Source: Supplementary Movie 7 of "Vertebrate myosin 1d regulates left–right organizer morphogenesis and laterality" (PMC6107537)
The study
The authors study myosin 1d, an actin-based motor, in the zebrafish embryo, using mutants and live imaging of Kupffer's vesicle (KV), the fluid-filled left-right organizer, whose lumen is lined by epithelial cells.

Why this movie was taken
It is the control, a Tg(dusp6:GFP-MA) embryo without the myo1d mutation, to be compared with a similar movie of a mutant. It shows KV epithelial cells live by 4D STED super-resolution microscopy, at about the 2-3 somite stage according to the text. Green is GFP-MA, which labels membranes of KV cells; the authors call the large rounded structures inside these cells vacuoles. Red is not explained for this movie: the related figure names H2BmCherry (nuclear), but red here also outlines membranes, so its identity is unsure. L marks the lumen. Single panel, deconvolved z stacks. Scale bar 5 µm. The printed clock runs from 0:00:00 to 0:02:26 (1 s per frame), but the methods give stacks every 8 s for 10 min, so true timing is unsure.

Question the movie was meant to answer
How do the vacuoles in KV epithelial cells behave over time: do they move, where and how fast, and does their size or number change?

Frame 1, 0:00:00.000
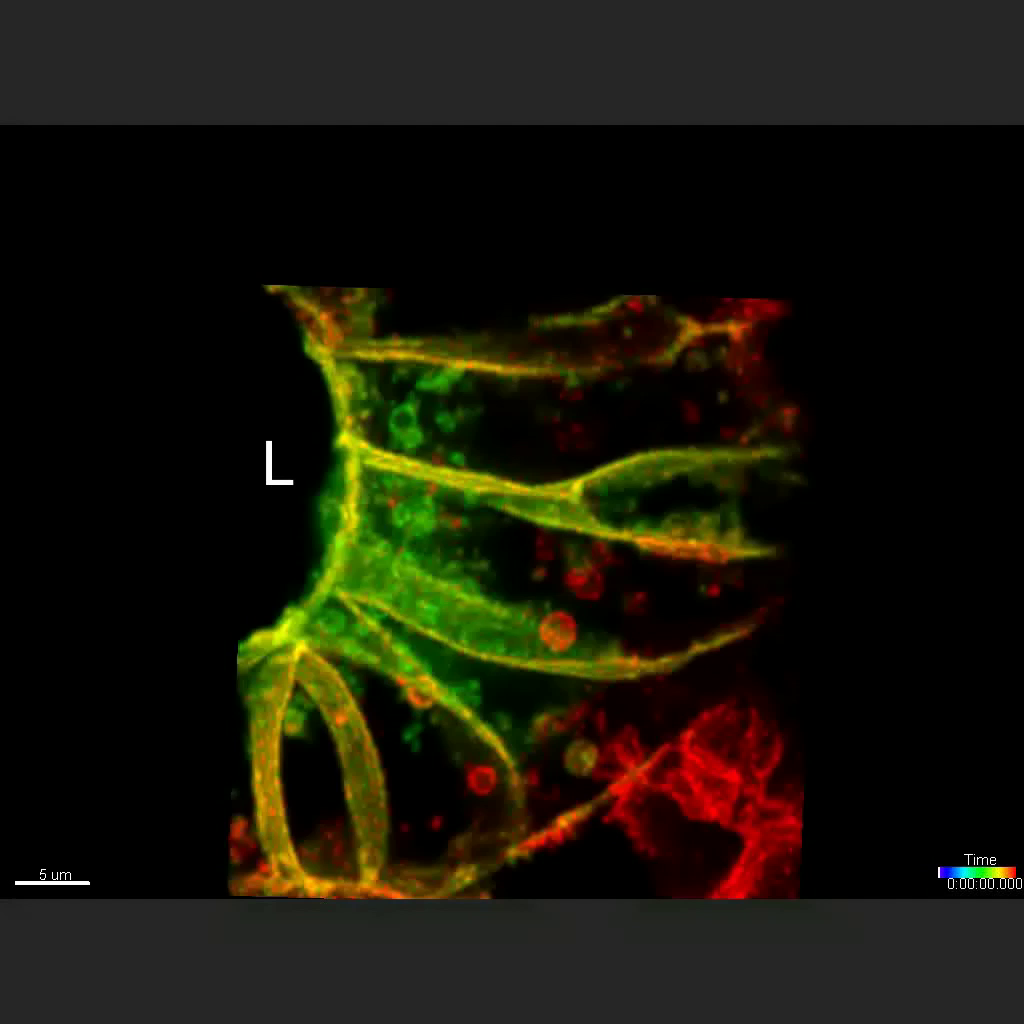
Kupffer's vesicle is the zebrafish left-right organizer, a fluid-filled sac lined by epithelial cells whose apical faces meet the lumen. From other work, these cells swell the lumen by driving ions, and water with them, across the epithelium (PMC5800858), and their motile cilia then stir the fluid into the asymmetric flow that sets left and right. At about 2-3 somites the lumen should still be expanding. The movie asks what vacuoles do in normal cells, as a baseline for embryos lacking the actin motor Myo1d. Vacuoles could carry fluid and membrane to the lumen, but a single frame cannot test that.

The epithelium is already polarized: a continuous GFP-MA-rich apical membrane borders the lumen, and long lateral membranes run back from it between tall cells, converging at narrow apices in places. Beneath the apical membrane lie clustered GFP-MA vesicles and, in the upper cell, a GFP-MA ring about 2 µm across, some 4 µm from the lumen; these are probably trafficking or endosomal compartments. Round vacuoles of similar size lie deeper, some outlined mainly by the second marker and at least two by both, so the compartments differ in membrane composition or origin. The largest, about 2.4 µm across, sits about 15 µm from the lumen, near a lateral membrane. The second marker outlines membranes here, so it is not behaving as a purely nuclear label.

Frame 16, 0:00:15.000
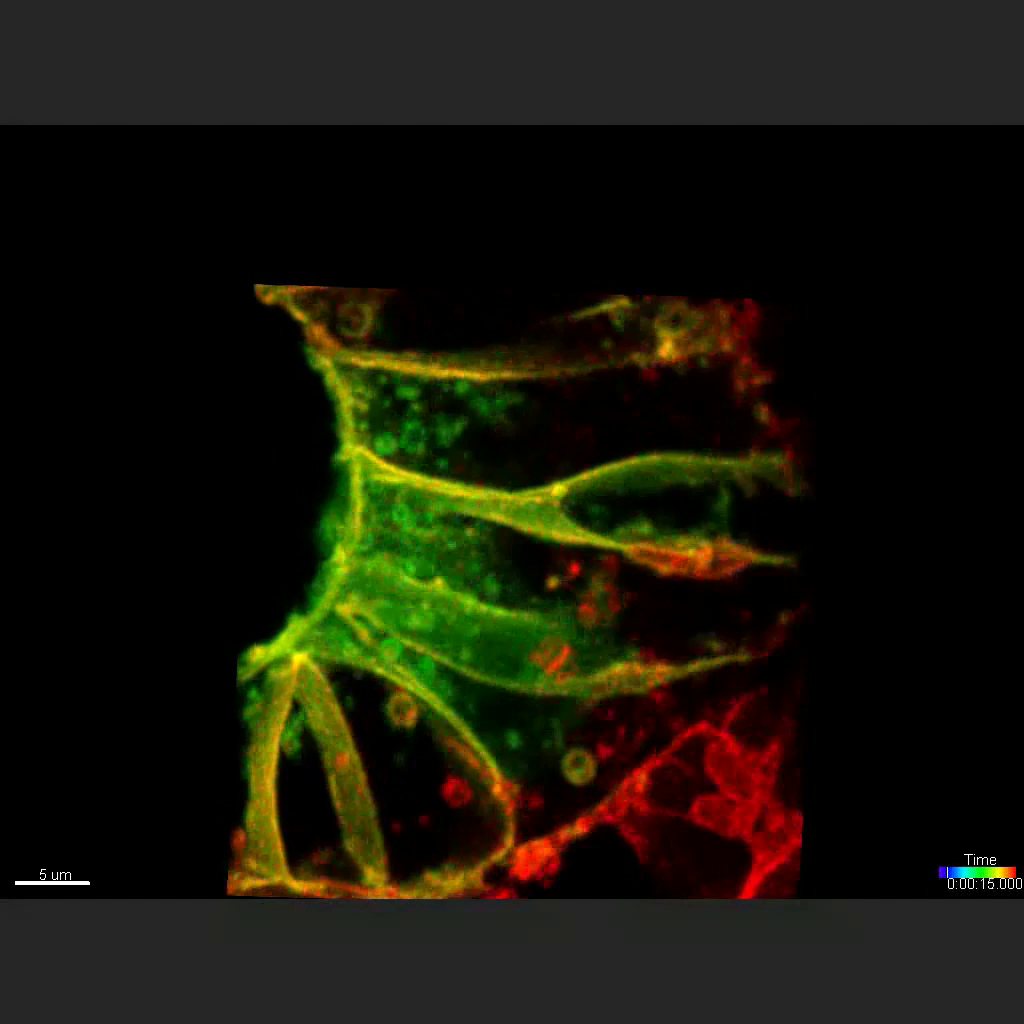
The deepest large vacuole becomes a pair, and none of the vacuoles has reached the lumen. It starts as a single ring filled with both markers; within about five seconds a second rounded profile lies against it, toward the lateral membrane, and a bright bar of the second marker marks their shared face. The partner may have come into contact from another depth or split off; neither contact nor division was resolved.

In a lower cell, a vacuole that had been against the lateral membrane now stands clear of it as a complete ring carrying both markers, roughly 1.5 µm from its starting point. A second-marker ring in that cell moved similarly, but the lateral membranes shifted too, so tissue movement accounts for part of this. The vacuole carrying both markers near the basal side mostly kept its place.

A compact body about 1 µm across, bright in both markers, becomes distinct on the upper cell's lateral membrane, about 14 µm from the lumen. It could be an endocytic bud or a vesicle held there. The upper cell's 2 µm apical GFP-MA ring stays about 4 µm from the lumen and only dims at the end. Motor-driven transport, perhaps along actin, is possible but untested here.

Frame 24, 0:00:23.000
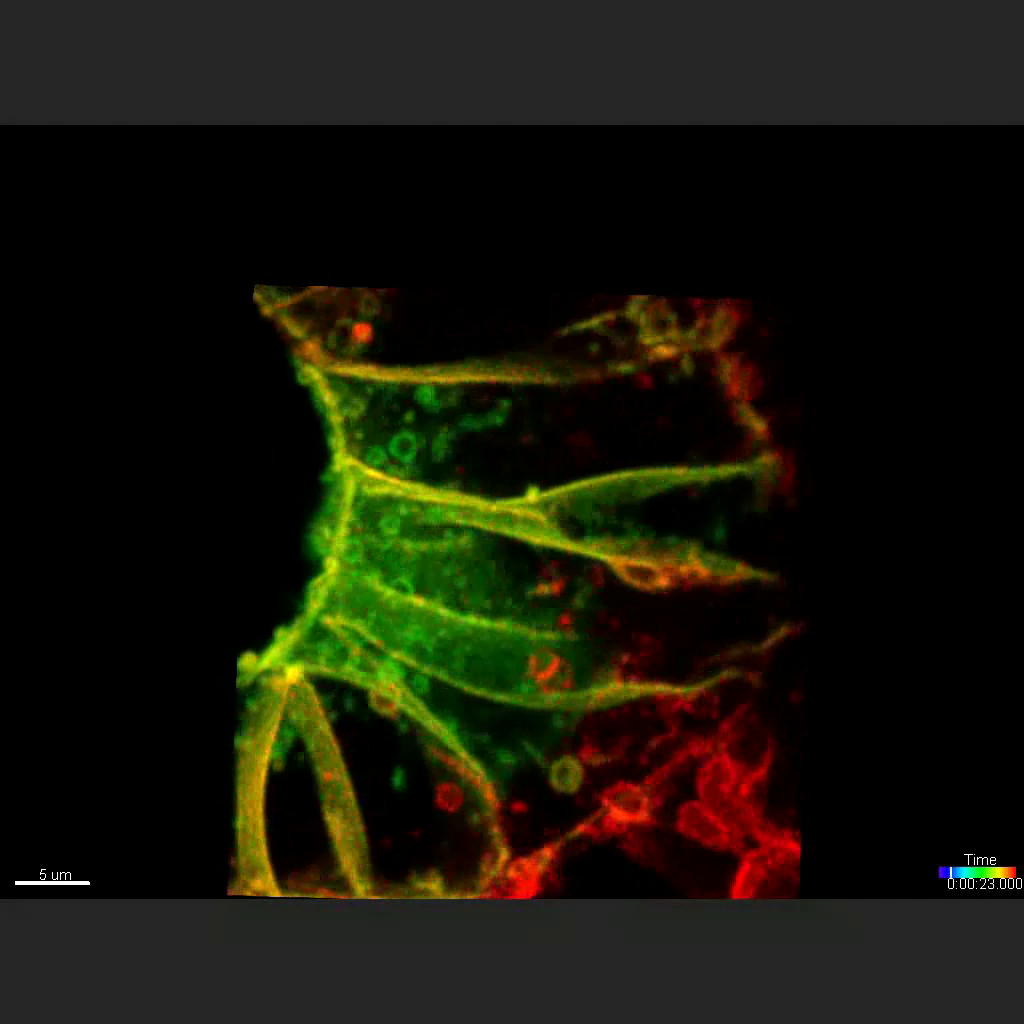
Vacuole movement looks individual and reversible rather than a march toward the lumen. The vacuole carrying both markers that had stood clear of the lateral membrane returns to touch it, moving about 1 µm more than the slight drift shared by the cells and the other vacuoles. Its deeper neighbours mostly just follow that drift, so this one is probably being moved locally, by cytoskeletal transport or by cytoplasmic flow; it does not visibly fuse with the membrane.

The deep vacuole pair keeps its size and the bar between its members, so the two stay apposed without merging.

In the upper cell, the apical GFP-MA ring regains its contrast within a few seconds at the same place and size, so its dimming was a brief loss of focus or depth rather than breakdown and rebuilding. The compact two-marker body stays attached to the lateral membrane as it shifts about 2 µm apically; the forked membrane moves the same way, so active transport cannot yet be separated from tissue movement. In the uppermost cell, a body rich in the second marker appears within the outline of a GFP-MA ring, moves to its side, then overlaps it again, possibly endosomal cargo or a separate vesicle at another depth. No vacuole discharges into the lumen.

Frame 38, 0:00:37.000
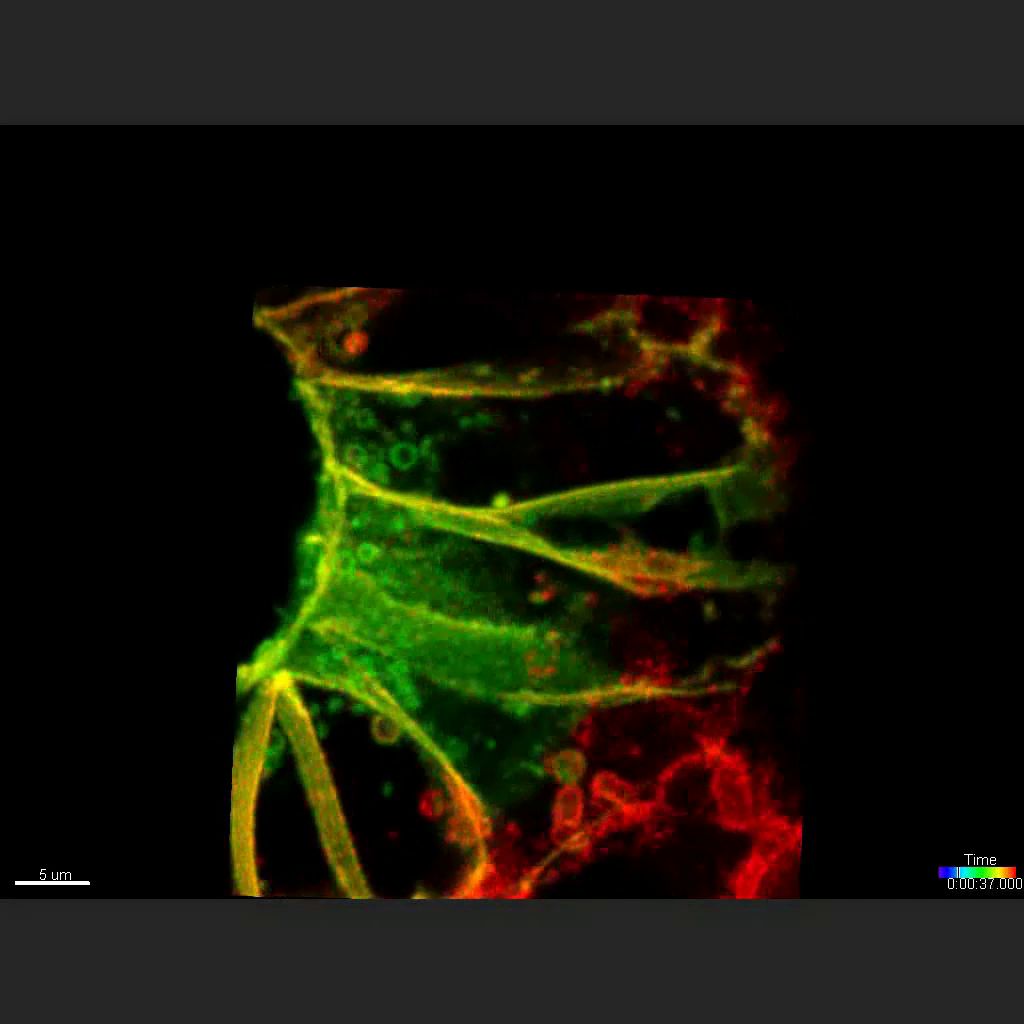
The most active vacuoles are now basal, away from the lumen. A ring rich in the second marker rounds up from the membrane tangle at the basal border near the vacuole carrying both markers, then opens into an irregular profile. A second, elongated ring appears along that border and ends up almost touching the two-marker vacuole. Budding from the basal membrane or local transport could build this cluster, as could vacuoles rising into the imaged depth, and these profiles may belong to an adjoining cell. Their outlines stay separate, so fusion is not shown.

The vacuole near the lateral membrane again swings clear, returns and separates, supporting reversible local motion. The upper cell's apical GFP-MA ring keeps its size without docking while the apical membrane moves about 0.7 µm away from it. The compact body stays on that cell's lateral membrane, reaching about 11 µm from the lumen. In the uppermost cell, the second-marker-rich body separates from the GFP-MA ring, overlaps it again and moves off to its side, so it is probably not held inside it here.

The deep pair's bar turns, and its outlines break into fragments. Fragmentation is possible, but because nearby lateral membranes also fade, a depth shift is at least as likely.

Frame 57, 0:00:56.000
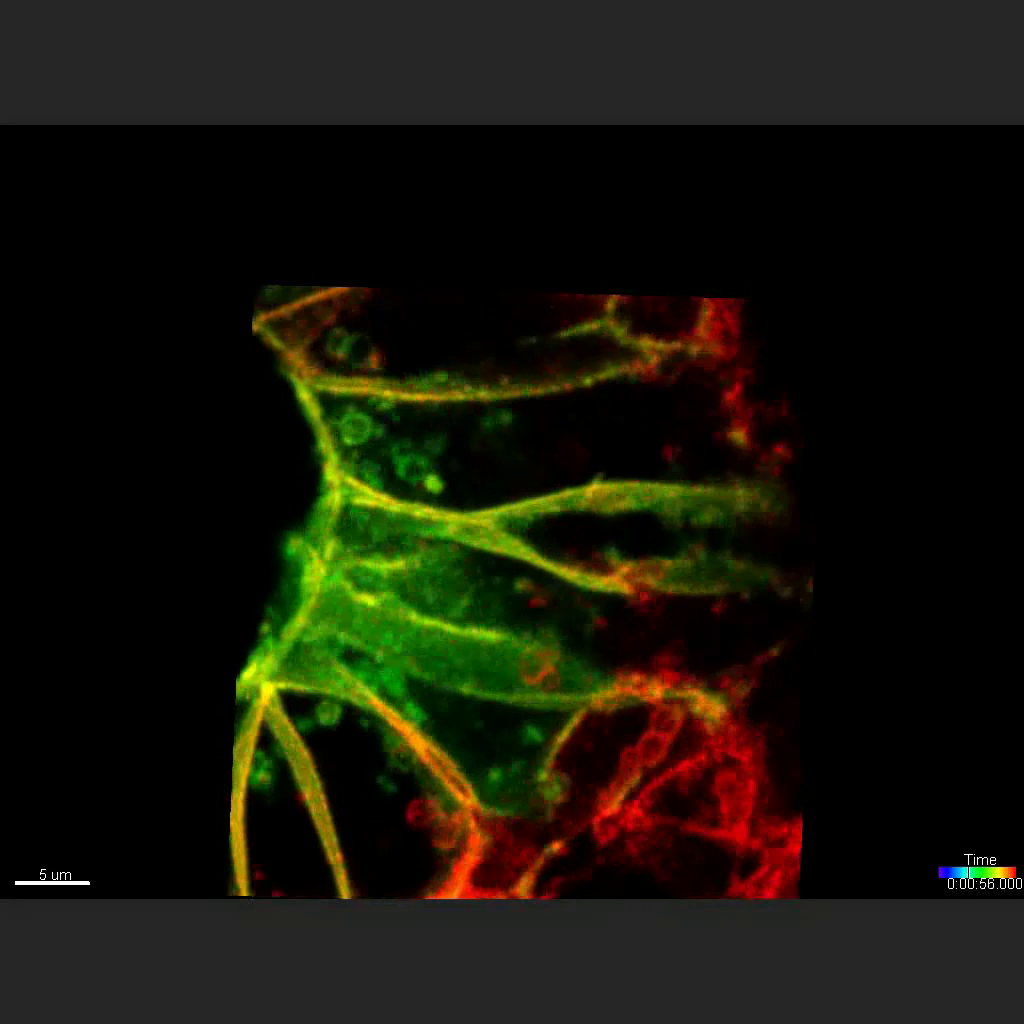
One compartment makes directed progress toward the lumen, unlike the reversible motion of its neighbours. In the upper cell, the compact body that had sat on the lateral membrane comes free of it at about 0:38, then moves 4–5 µm apically to about 6.5 µm from the lumen, while the apical membrane barely shifts. It still carries some of the second marker. Endocytosis from the lateral membrane followed by motor-driven transport is likely, but the track and motor are unknown. A second GFP-MA ring becomes distinct about 2 µm beneath the apical membrane, without docking; the first stays about 5 µm away.

Basally, the second-marker-rich profiles broaden into an irregular compartment, then draw out into a beaded chain. Merging followed by tubulation could explain this, as could changing depth through a folded membrane. A curved membrane now separates them from the GFP-rich cell, so they probably belong to its neighbour; the vacuole carrying both markers stays at that boundary.

The deep vacuole pair again shows its bar at similar size, so its broken outline probably reflected depth, not fragmentation. No vacuole visibly empties into the lumen.

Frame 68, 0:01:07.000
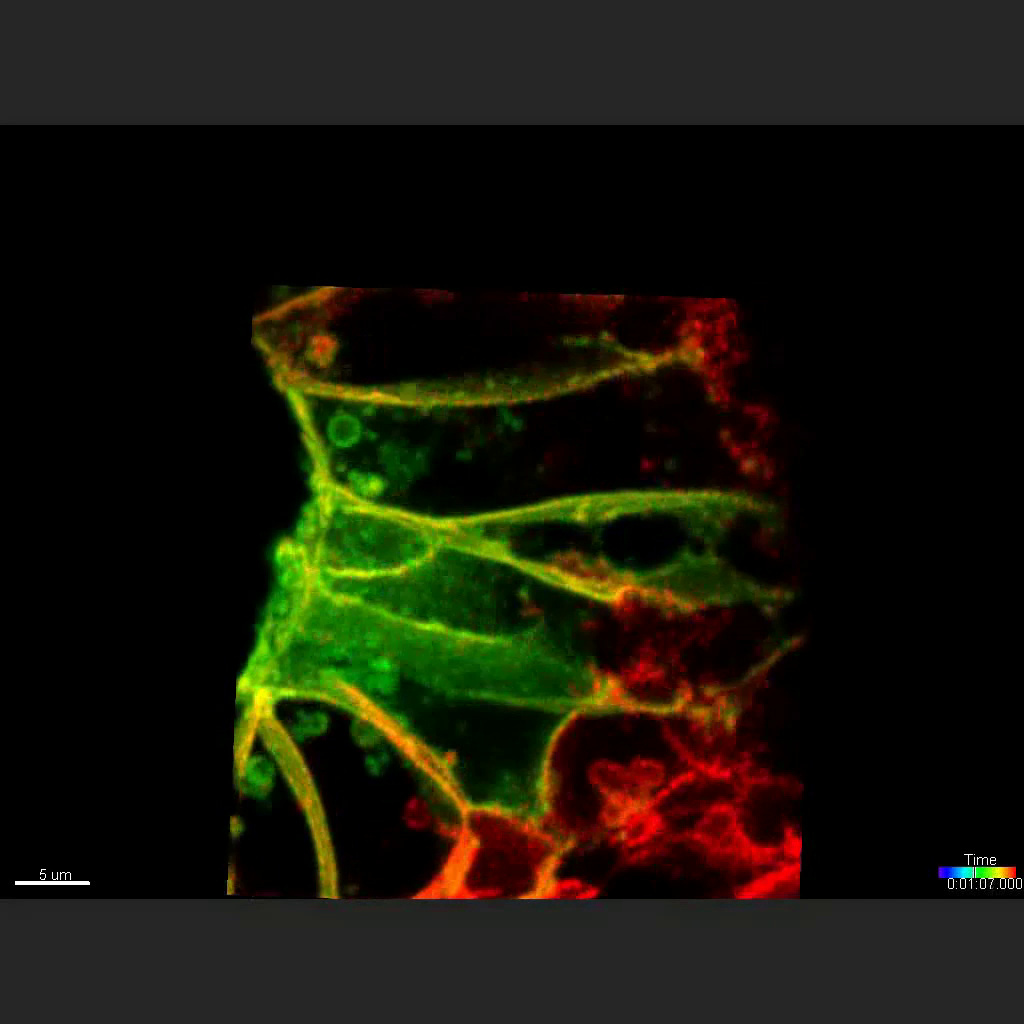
Apical compartments gather and touch beneath the luminal membrane while deeper vacuoles leave view, and no vacuole visibly opens into the lumen. In the upper cell, the compact body continues apically, gaining about 3 µm on the membrane and stopping about 3.4 µm from it, against a fainter subapical vesicle. This strengthens the case for directed transport, probably motor-driven. The ring nearest the lumen keeps its size and lies about 2.2 µm from the membrane, which would fit a local tether. The older apical ring behind it spreads into an irregular patch and is lost at the end, by collapse, fusion or depth change. In the uppermost cell, the second-marker-rich body moves about 2–3 µm toward the apex onto the paired GFP-MA rings, which lose their separate outlines as it overlaps them; contact and merging are plausible, overlap in depth remains possible.

Deeper, the barred pair breaks into pieces near the lateral membrane and is not recovered; the two-marker vacuole at the basal boundary fades to a faint rounded profile. Rupture, fusion or movement out of view all fit, but a closing membrane profile at a central apex shows that the section through these cells is changing too. In the basal neighbour, the beaded chain shortens into a lobed cluster, so that tubule was transient or folded through depth.

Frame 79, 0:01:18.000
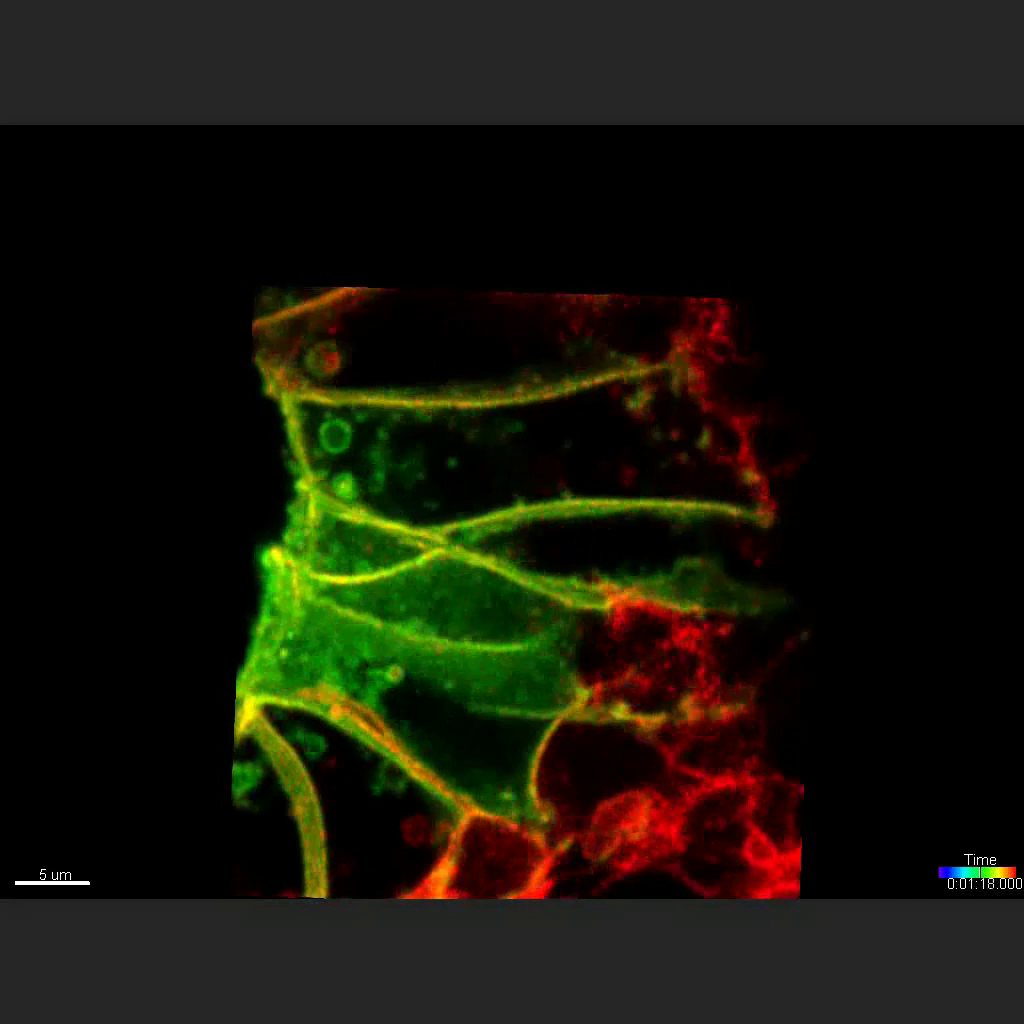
Beneath the upper cell's apex, two compartments appear to become one. The compact body, about 1 µm across during its run, lies against a fainter vesicle and within about three seconds the pair forms a single rounded GFP-MA body about 2 µm across, which then follows the drift of the apex. Fusion is the simplest reading, though overlap in depth is not excluded. The neighbouring GFP-MA ring stays about 2 µm across, 2.3–2.5 µm from the apical membrane.

In the basal neighbour, the lobed cluster elongates, its lobes lose their separation, and one outlined compartment about 6 µm long results. Fusion could produce this, but so could cutting a folded compartment at another depth. The latter gains weight because the lateral membrane dividing the GFP-rich region into two cells loses its apical stretch, leaving a deep line that crosses into the basal neighbour: cells are overlapping in depth here.

In the uppermost cell, the combined compartment resolves into a GFP-MA ring with an off-centre, second-marker-rich body within its outline, as cargo or an overlying vesicle would look. The GFP-rich cell's subapical cluster fades, leaving one small two-marker ring, through trafficking or loss from view. The lateral membrane below it parts into a narrow spindle, possibly an intercellular gap or an oblique fold.

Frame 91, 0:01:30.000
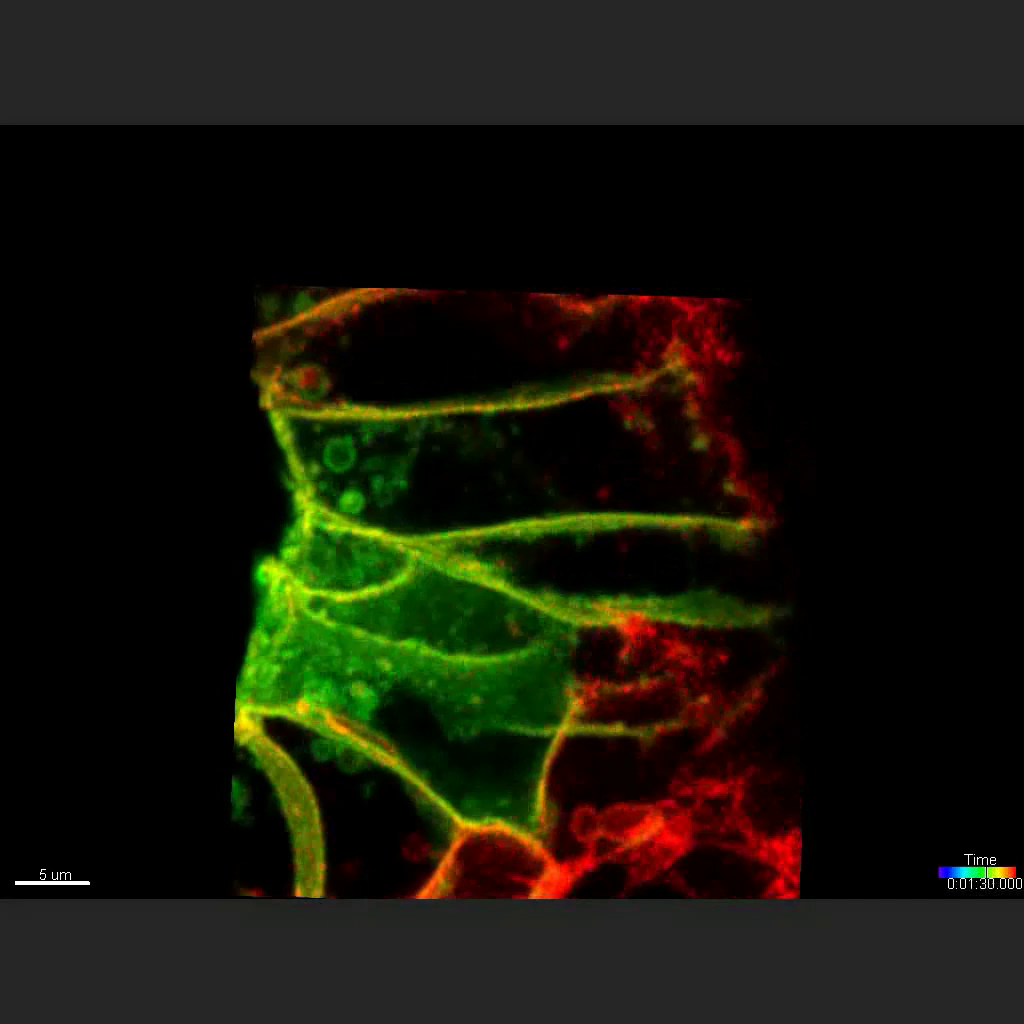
Vacuoles near the lumen keep moving independently of one another, still without fusing. In the uppermost cell, the GFP-MA ring moves roughly 1 µm closer to its apical corner, beyond the shared tissue drift. Its second-marker-rich body stays within the outline, which strengthens the reading of enclosed cargo or an internal vesicle. In the cell below, the 2 µm ring and the compact body keep their size and follow most of the drift, but the apical membrane draws slightly away, so any tether is loose.

Small vesicles again crowd beneath the apex of the GFP-rich cell, so their earlier fading was probably passage out of view rather than consumption by trafficking.

In the basal neighbour, the large compartment flattens, and a separate ring about 1.5–2 µm across becomes distinct at its end nearest the GFP-rich cell. Fission could produce this, arguing against a stable fusion product. However, the surrounding membranes also reorganise, and the narrow central apex shortens in profile, so changing depth remains equally plausible.

